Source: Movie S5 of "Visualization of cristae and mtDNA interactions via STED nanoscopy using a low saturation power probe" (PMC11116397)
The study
The authors made a photostable dye, HBmito Crimson, that lights up in the mitochondrial inner membrane, and used it for live-cell STED super-resolution imaging of cristae (the folds of the inner membrane) together with mitochondrial DNA (mtDNA).

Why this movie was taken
It is one of several dual-colour recordings of mitochondrial networks in living cells, with no drug treatment mentioned. The cell line is not stated for this movie; COS7 is named for most of the paper's imaging. Magenta is HBmito Crimson (inner membrane, including cristae), imaged by STED; green is SYBR Gold (a nucleic acid dye used to mark mtDNA), imaged by ordinary confocal, so the green spots are less sharply resolved than the magenta. Single panel; the white arrow was added by the authors to mark mtDNA. The printed clock runs from 00:00 to 01:01, apparently minutes:seconds. Scale bar 1 µm.

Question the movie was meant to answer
In a branched mitochondrion, how do the mtDNA and the surrounding cristae behave over time, in position and arrangement?

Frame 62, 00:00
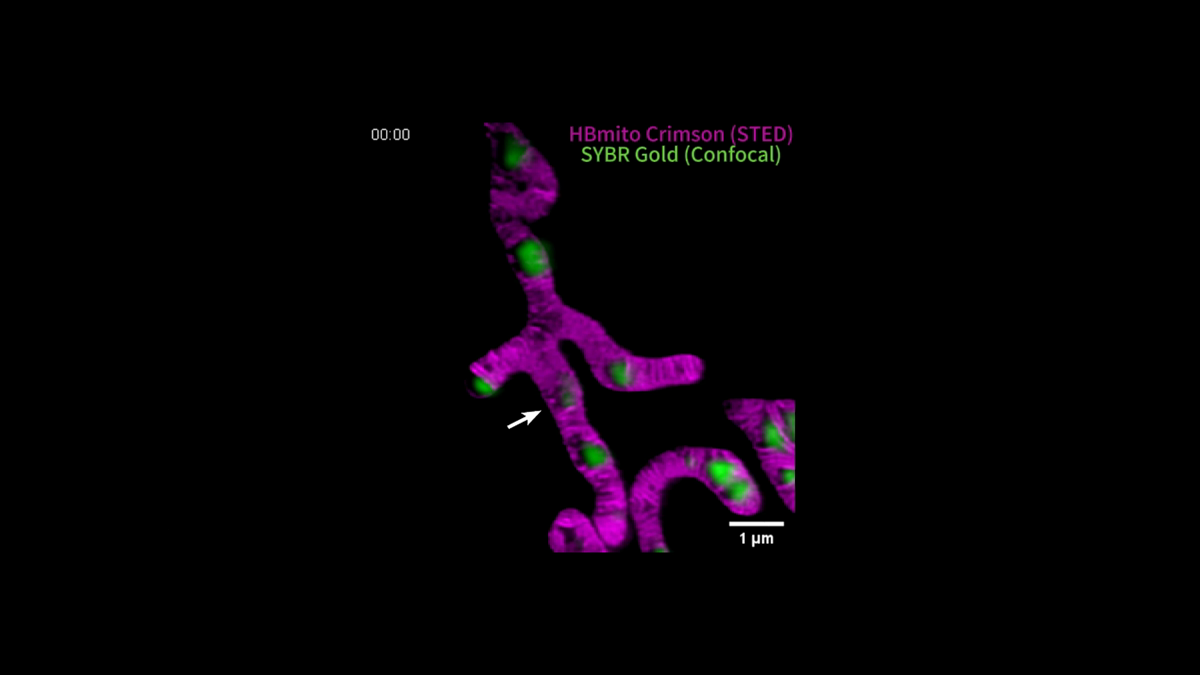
This mitochondrion is a branched tube whose inner membrane folds into cristae, the sheets that carry the respiratory chain and ATP synthase, while its DNA sits in the matrix packed by TFAM into nucleoids. From other work, MICOS holds the crista junctions, ATP synthase dimers bend the crista edges, and nucleoids, only about 100 nm across, generally occupy the voids between crista stacks (PMC6712041). The movie asks whether this arrangement holds over a minute in a living branched network, or whether DNA and folds shift together.

Most of the network is densely folded: HBmito Crimson shows closely stacked cristae running across the tubes, clearest in the free arm and the curved neighbouring mitochondrion, with no general swelling. Around the branch point the folds are less regular, probably because tubes of different axes meet there, although tilted cristae would also blur. SYBR Gold marks discrete nucleoids spaced along the arms, several in pockets where inner-membrane signal is weak. The short side arm is different: its cristae stop short of the end, leaving a fold-free compartment with a faint, thin rim that encloses its terminal nucleoid. In the curved neighbour, a strip of membrane separates two adjoining nucleoids. The arrowed nucleoid, about 0.9 µm below the cleft between the free and lower arms, is stretched along the tube and much fainter than the next one down, perhaps because it holds less DNA or lies out of focus.

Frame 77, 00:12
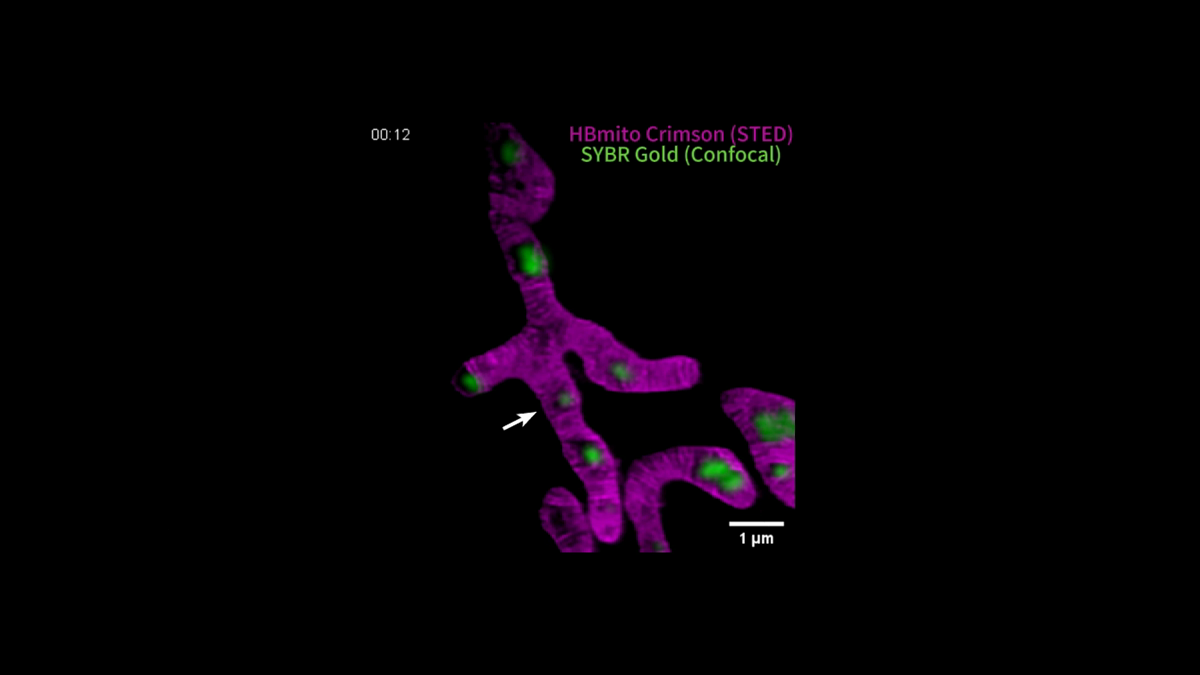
The nucleoids largely hold their places along the branched mitochondrion over these 12 s, while the tubes around them shift. The short side arm reaches about 0.2 µm farther out with its nucleoid still inside the thin-walled end compartment, so the DNA travels with the tube, perhaps pulled by motors on microtubules, rather than sliding through the matrix. The cleft between the free and lower arms has also become shallower by about 0.2 µm, so the branch point creeps down the lower arm while the arrowed nucleoid stays put. That nucleoid is now one compact spot instead of a streak along the tube; it may have condensed, rotated or come into focus. The next nucleoid down keeps its membrane-poor pocket, which supports a lasting cristae-free niche.

In the curved neighbour, the strip of membrane between the two paired nucleoids is gone and they now share one pocket, about 0.35 µm apart instead of 0.5 µm. A fold there probably withdrew or tilted; confocal blur cannot show whether the DNA itself joined. The lower arm still ends in a rounded tip against the curled mitochondrion, with no sign of fission. Every nucleoid has lost SYBR Gold signal, so bleaching probably accounts for much of the dimming in the free arm. Cristae still cross the tubes but with lower contrast, so individual folds cannot be matched.

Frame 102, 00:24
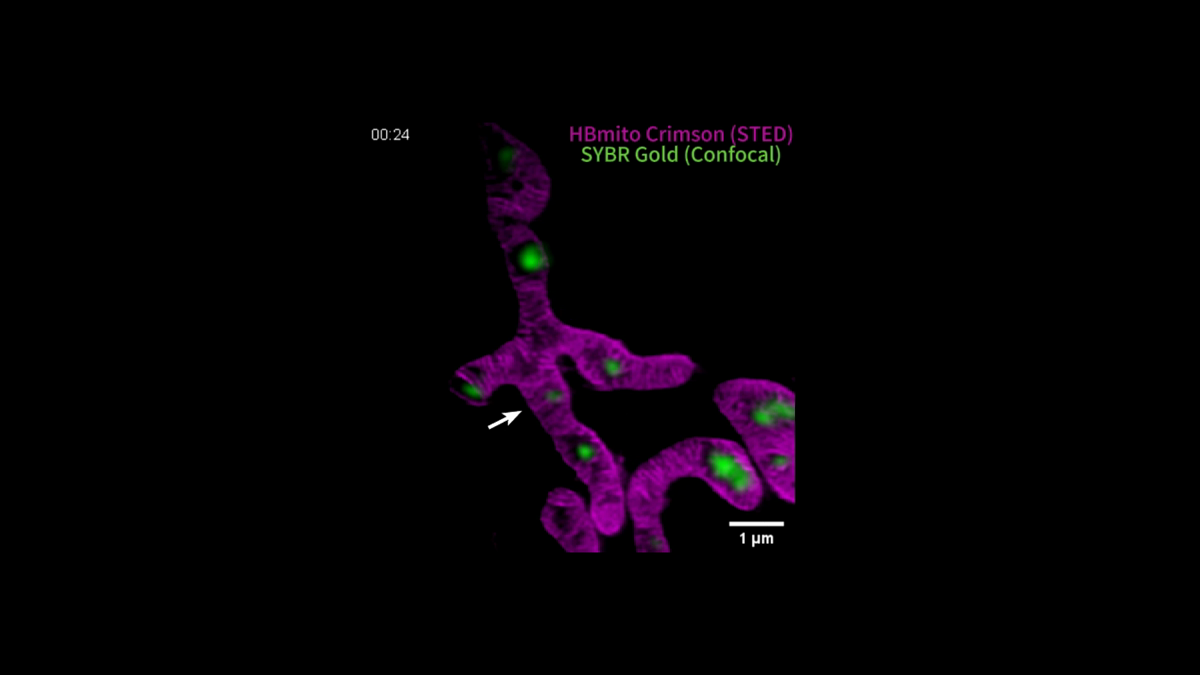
The nucleoids still mostly ride with their tubes. The upper lower arm sways about 0.2 µm toward the short arm, and the arrowed nucleoid moves sideways with its walls by the same amount, keeping its 1.1 to 1.2 µm spacing from the next nucleoid. Cytoskeletal pulling could drive this, with the mtDNA tethered to the inner membrane or hemmed in by folds. The branch point does not simply sway with it: the cleft between the arms becomes slightly shallower again and a faint film now bridges it, so the junction lies nearer the arrowed nucleoid, about 0.7 µm away compared with 0.9 µm at the start.

Locally, the arrangement is being remodelled. The short arm's end compartment becomes oblong, with a bright fold now dividing it from a second, smaller membrane-poor space; its nucleoid lies as an oblique streak between that fold and the thin outer wall, rather than between two cristae. The pocket beside the arrowed nucleoid is less clear, so cristae may have moved closer, or membrane above or below it now overlaps. The next nucleoid keeps its gap, so niches differ in stability.

The free arm's nucleoid is more compact and peaks brighter, but its total signal has not risen, so it has condensed, turned or come into sharper focus on top of a general fading. That arm's blunt tip has become tapered, perhaps under tension.

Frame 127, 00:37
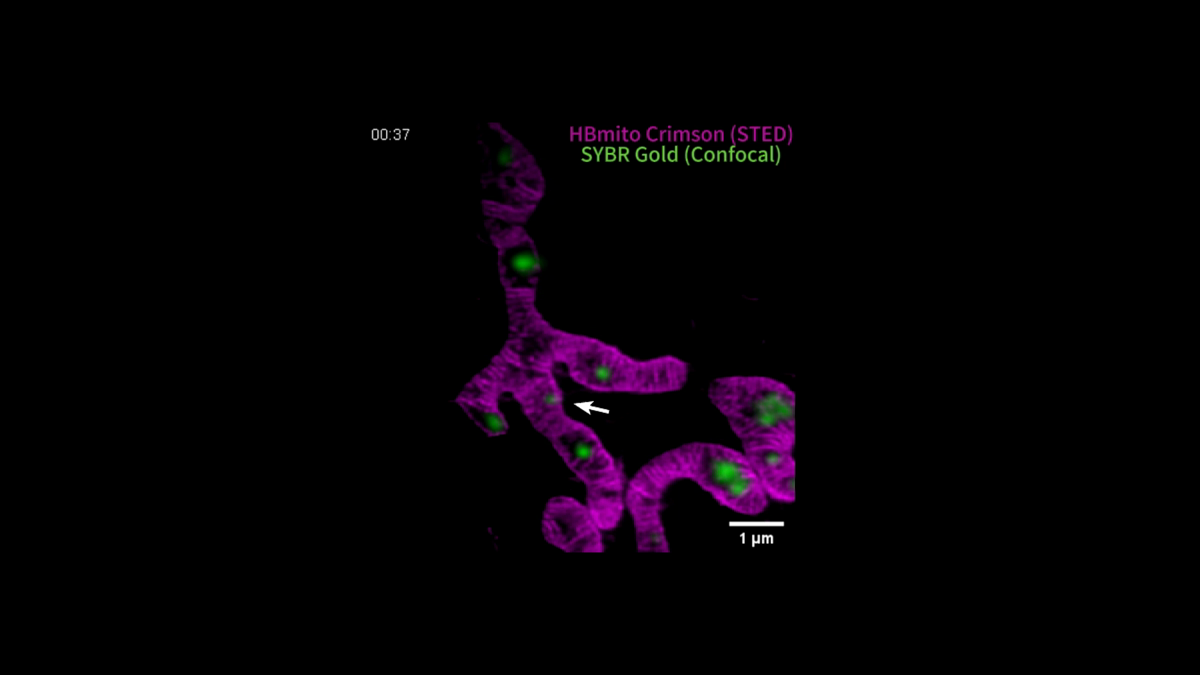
The short side arm swings about 0.5 µm and its thin-walled end compartment stretches sideways into a hook, carrying the nucleoid about 0.7 µm in 13 s, the largest DNA displacement so far. The nucleoid ends at the far end of the elongated compartment, so most of its movement is the arm's, but part is a shift inside a space with no folds to hold it. A motor or a moving contact with another organelle could bend the arm, but neither is labelled.

The arrowed nucleoid has hardly moved, yet the branch point keeps approaching: the cleft between the arms is reduced to a small gap about 0.65 µm away, closed off below by a film of membrane signal. The nucleoid was already slightly off-centre toward the free arm and is now roughly 0.1 µm nearer that wall, with cristae filling much of the tube beside it; folds may have closed in, although tube rotation fits equally well. The branch point itself has opened a membrane-poor pocket, with long folds between it and the lower arm, and this pocket holds no DNA signal. The next nucleoid and the upper-arm one keep clear pockets, the latter bounded by tightly stacked transverse cristae.

The free arm's tip is blunt again with distinct cristae, so its tapering was transient. The curved neighbour's paired nucleoids again show as two lobes within their shared pocket, arguing against merging of the DNA. That mitochondrion now touches the one beside it, but contact alone does not show fusion.

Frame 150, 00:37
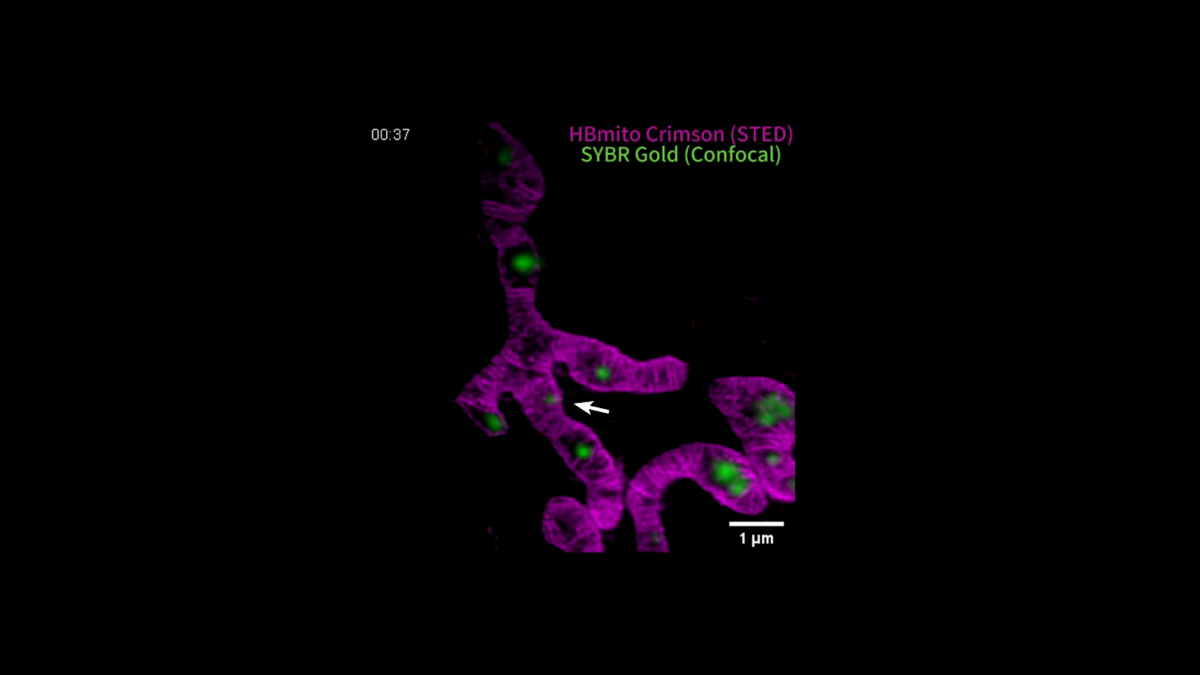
The mitochondria show no visible change here, and because the printed clock stays at 00:37 this is probably the same acquired image held on screen. The arrowed nucleoid beside the tube wall, the next nucleoid in its membrane-poor pocket, the hooked short arm and the touching neighbours all match the previous view, down to individual cristae. No biological time has demonstrably passed, so this match is not evidence that the mtDNA is anchored or that the folds are stable.

It also leaves the open question about the arrowed nucleoid where it was: a sideways shift with cristae closing in and a rotation of the tube remain equally possible. Separating them needs a later time point, where a rotated tube should show its wall and folds changing together with the DNA, whereas local remodelling should move the nucleoid relative to the folds beside it.

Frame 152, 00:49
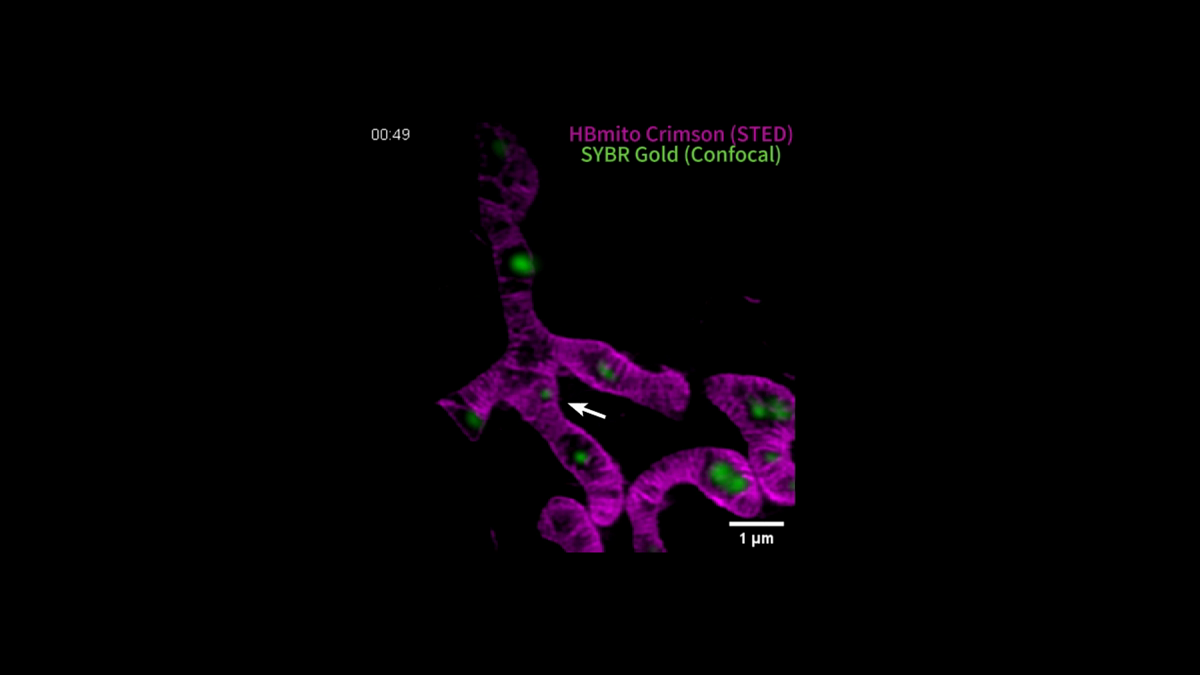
The branch point closes most of its remaining distance to the arrowed nucleoid. The gap between the free and lower arms fills in, moving the junction's edge about 0.2 µm down the lower arm, so the nucleoid lies only about 0.4 µm from it, half its starting distance. The filling could be fusion of the arms' facing walls or the free arm's root sliding along the tube; a change of focus or overlap could look similar. The nucleoid also moves a little itself, about 0.1 µm toward the junction, and its spacing from the next nucleoid grows from about 1.1 to 1.3 µm. That favours local movement or stretching of this segment over rotation alone. It is compact and bordered by curved membrane, while long folds still separate it from the empty membrane-poor pocket at the branch point.

The next nucleoid sits toward the far edge of a wider membrane-poor pocket, with cristae packed beyond it, so the niche persists while its shape changes. In the free arm, the nucleoid becomes an oblique streak beside newly distinct transverse cristae, as if confined between folds, though rotation could do the same. That arm's tip broadens and bends.

The short arm's hook partly opens: its end compartment becomes a pointed wedge and the nucleoid moves back about 0.4 µm, but it remains about 0.5 µm from where it lay before the arm bent.

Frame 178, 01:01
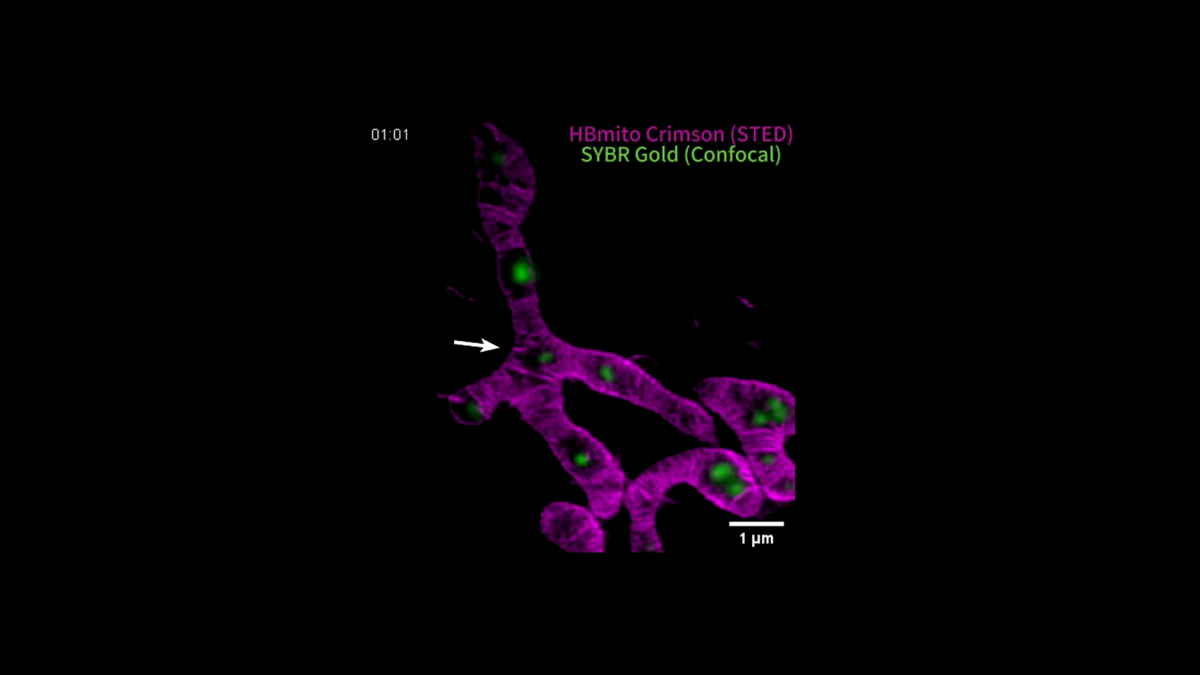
The arrowed nucleoid moves within the mitochondrion, from the lower arm into the branch point. It shifts about 0.7 µm in 12 s while the next nucleoid and the free-arm nucleoid stay nearly in place and the cleft moves only about 0.1 µm the opposite way, so neither segment stretching nor the junction's own creep explains this step. Spacing to the next nucleoid grows from about 1.3 to 2 µm. Replacement by another nucleoid coming into focus cannot be excluded between snapshots.

It now occupies the junction's membrane-poor pocket, which was already open but empty, with long oblique folds between it and the lower arm, where cristae fill its former site. Other work finds that branch points tend to hold a matrix void, occupied by a nucleoid in about two-thirds of cases (PMC11385563). The DNA therefore seems to have entered an existing niche and crossed the site of the separating folds. These probably parted or re-formed, but the images cannot show whether cristae pushed it, yielded to it, or moved with a shared inner-membrane attachment.

The free arm's tip advances roughly 0.9 µm between its two neighbours, close to both. The arm's outer half narrows as it lengthens, which fits pulling from the end, and its nucleoid is left behind. The short arm's end compartment rounds up again around its fading nucleoid. DNA mobility is therefore local: other nucleoids in the arms keep their niches while one moves to a new crista-bounded region.

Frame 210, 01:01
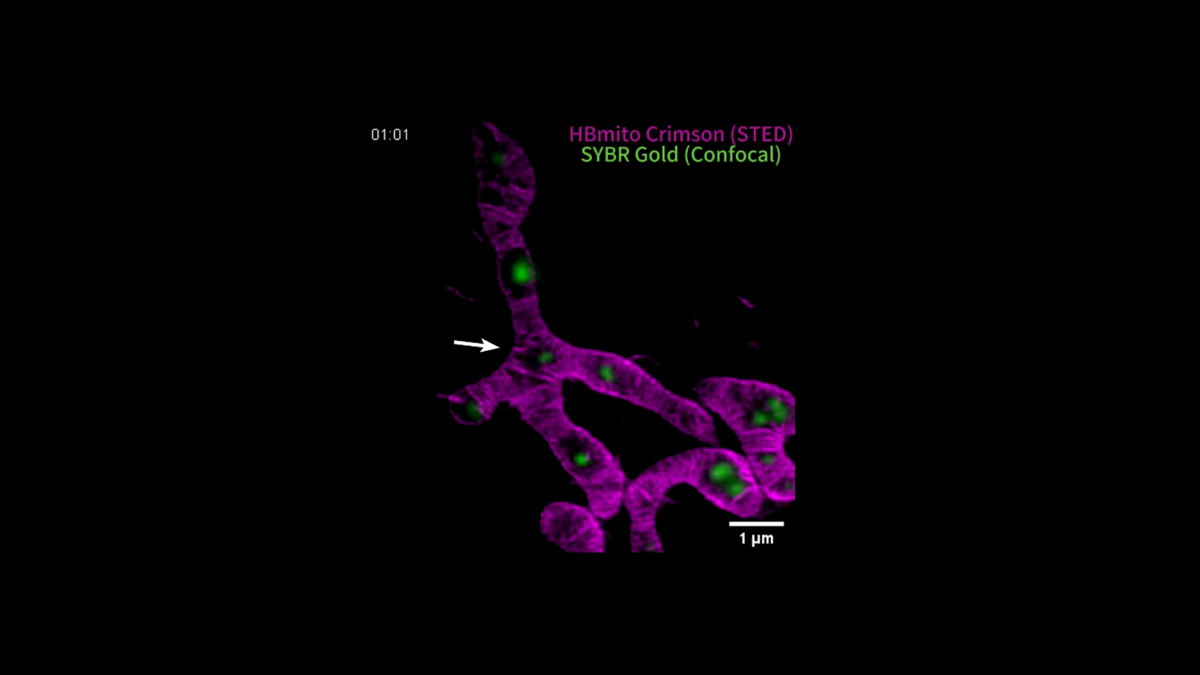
The mitochondria show no visible change. The clock stays at 01:01 and individual cristae and nucleoids match the previous view, so this is probably the last acquired image held on screen. The arrowed nucleoid's stay in the branch point therefore rests on a single time point, and its stillness here does not show that it has settled or become tethered there. Likewise, the free arm's tapered tip remains close to its neighbours, but nothing shows whether it would go on to fuse or retract.

Over the minute, most nucleoids kept their niches or moved with their tubes, while one came to lie in the branch point in two ways: the junction first advanced along the lower arm toward a nearly stationary nucleoid, and the nucleoid then apparently moved the rest of the way into a pocket that was already open. The arm and junction probably share one continuous matrix, so this is movement between neighbouring crista-bounded regions. Whether the folds let the DNA through or were pushed aside remains unresolved at 12-s sampling.

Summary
Cristae carry the respiratory machinery, while mtDNA nucleoids sit in the matrix between folds. In this branched mitochondrion, most nucleoids kept their order and membrane-poor pockets as the tubes moved. Throughout, the branch point crept down the lower arm: the cleft between the free and lower arms became shallower by about 0.75 µm, mostly by 00:49. The short arm bent by 00:37, moving its terminal nucleoid about 0.7 µm, and only partly reopened by 00:49; external pulling is likely, though no motor or cytoskeleton was labelled. That nucleoid lay in a thin-walled end compartment without cristae, which kept changing shape. Elsewhere in the arms cristae stayed broadly transverse but changed tilt and spacing around nucleoids.

The arrowed nucleoid behaved differently. Until 00:49 it stayed in the lower arm while the junction approached, cutting its distance from the cleft from about 0.9 to 0.4 µm. By 01:01 it apparently lay in the branch point, about 0.7 µm farther on, in a pocket that was open but empty at 00:37 and 00:49, with oblique folds behind it and cristae across its former site. The free arm meanwhile extended between its neighbours without its nucleoid moving along. DNA therefore travels with its tube or, less often, within it.

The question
The movie answers this partly. Most nucleoids kept their neighbourhoods while tubes bent (00:00 to 00:37), and the next nucleoid down the lower arm kept its gap throughout. The arrowed nucleoid apparently moved from the lower arm to the branch point, best shown by comparing 00:49 with 01:01, when nearby nucleoids served as nearly fixed references. Its arrival combined advance of the junction with movement of the DNA. Fold arrangement and DNA position appear linked, since the junction's pocket opened before the DNA entered it, but order alone does not show that the pocket caused the move. Individual folds cannot be followed across 12 s, SYBR Gold is diffraction-limited and fades severalfold, focus changes could substitute one nucleoid for another, and the relocation rests on one event and one endpoint.

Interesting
1. One nucleoid entered the branch point while its neighbours stayed. It may have been weakly tethered, and the advancing junction may have brought an open, cristae-poor space within its reach. Other live imaging found nucleoids trapped between crista stacks for minutes, as if cristae were diffusion barriers (PMC9907107), so this crossing is notable. Moderately sure of the movement, unsure of the cause. Test with second-scale 3D tracking of tagged TFAM, with and without MICOS depletion.

2. The free arm's tip advanced about 0.9 µm between 00:49 and 01:01, leaving its nucleoid behind. The arm's outer half narrowed as it lengthened and its projected area changed little, which favours stretching by end-pulling over feeding in new membrane. In other cells, KIF5B pulls out thin tubules that nucleoids may or may not enter (PMC7478960). Confident of the extension, unsure of the mechanism. Image microtubules and ER, and depolymerise microtubules; photoactivatable matrix GFP would test whether the tip later fuses with a neighbour.

3. Some nucleoids sit in unusually open spaces: the short arm's cristae-free end was there from the start, the membrane strip between the curved neighbour's paired nucleoids was lost by 00:12, and the pocket of the next nucleoid down the lower arm looks somewhat wider late on. Cristae may withdraw or the matrix may swell locally, perhaps from light or DNA-dye stress. Low confidence in the cause, because focus may differ and the outer membrane is unlabelled. Compare illumination doses, omit SYBR Gold, monitor membrane potential, label the outer membrane, and check pocket volume by electron tomography.

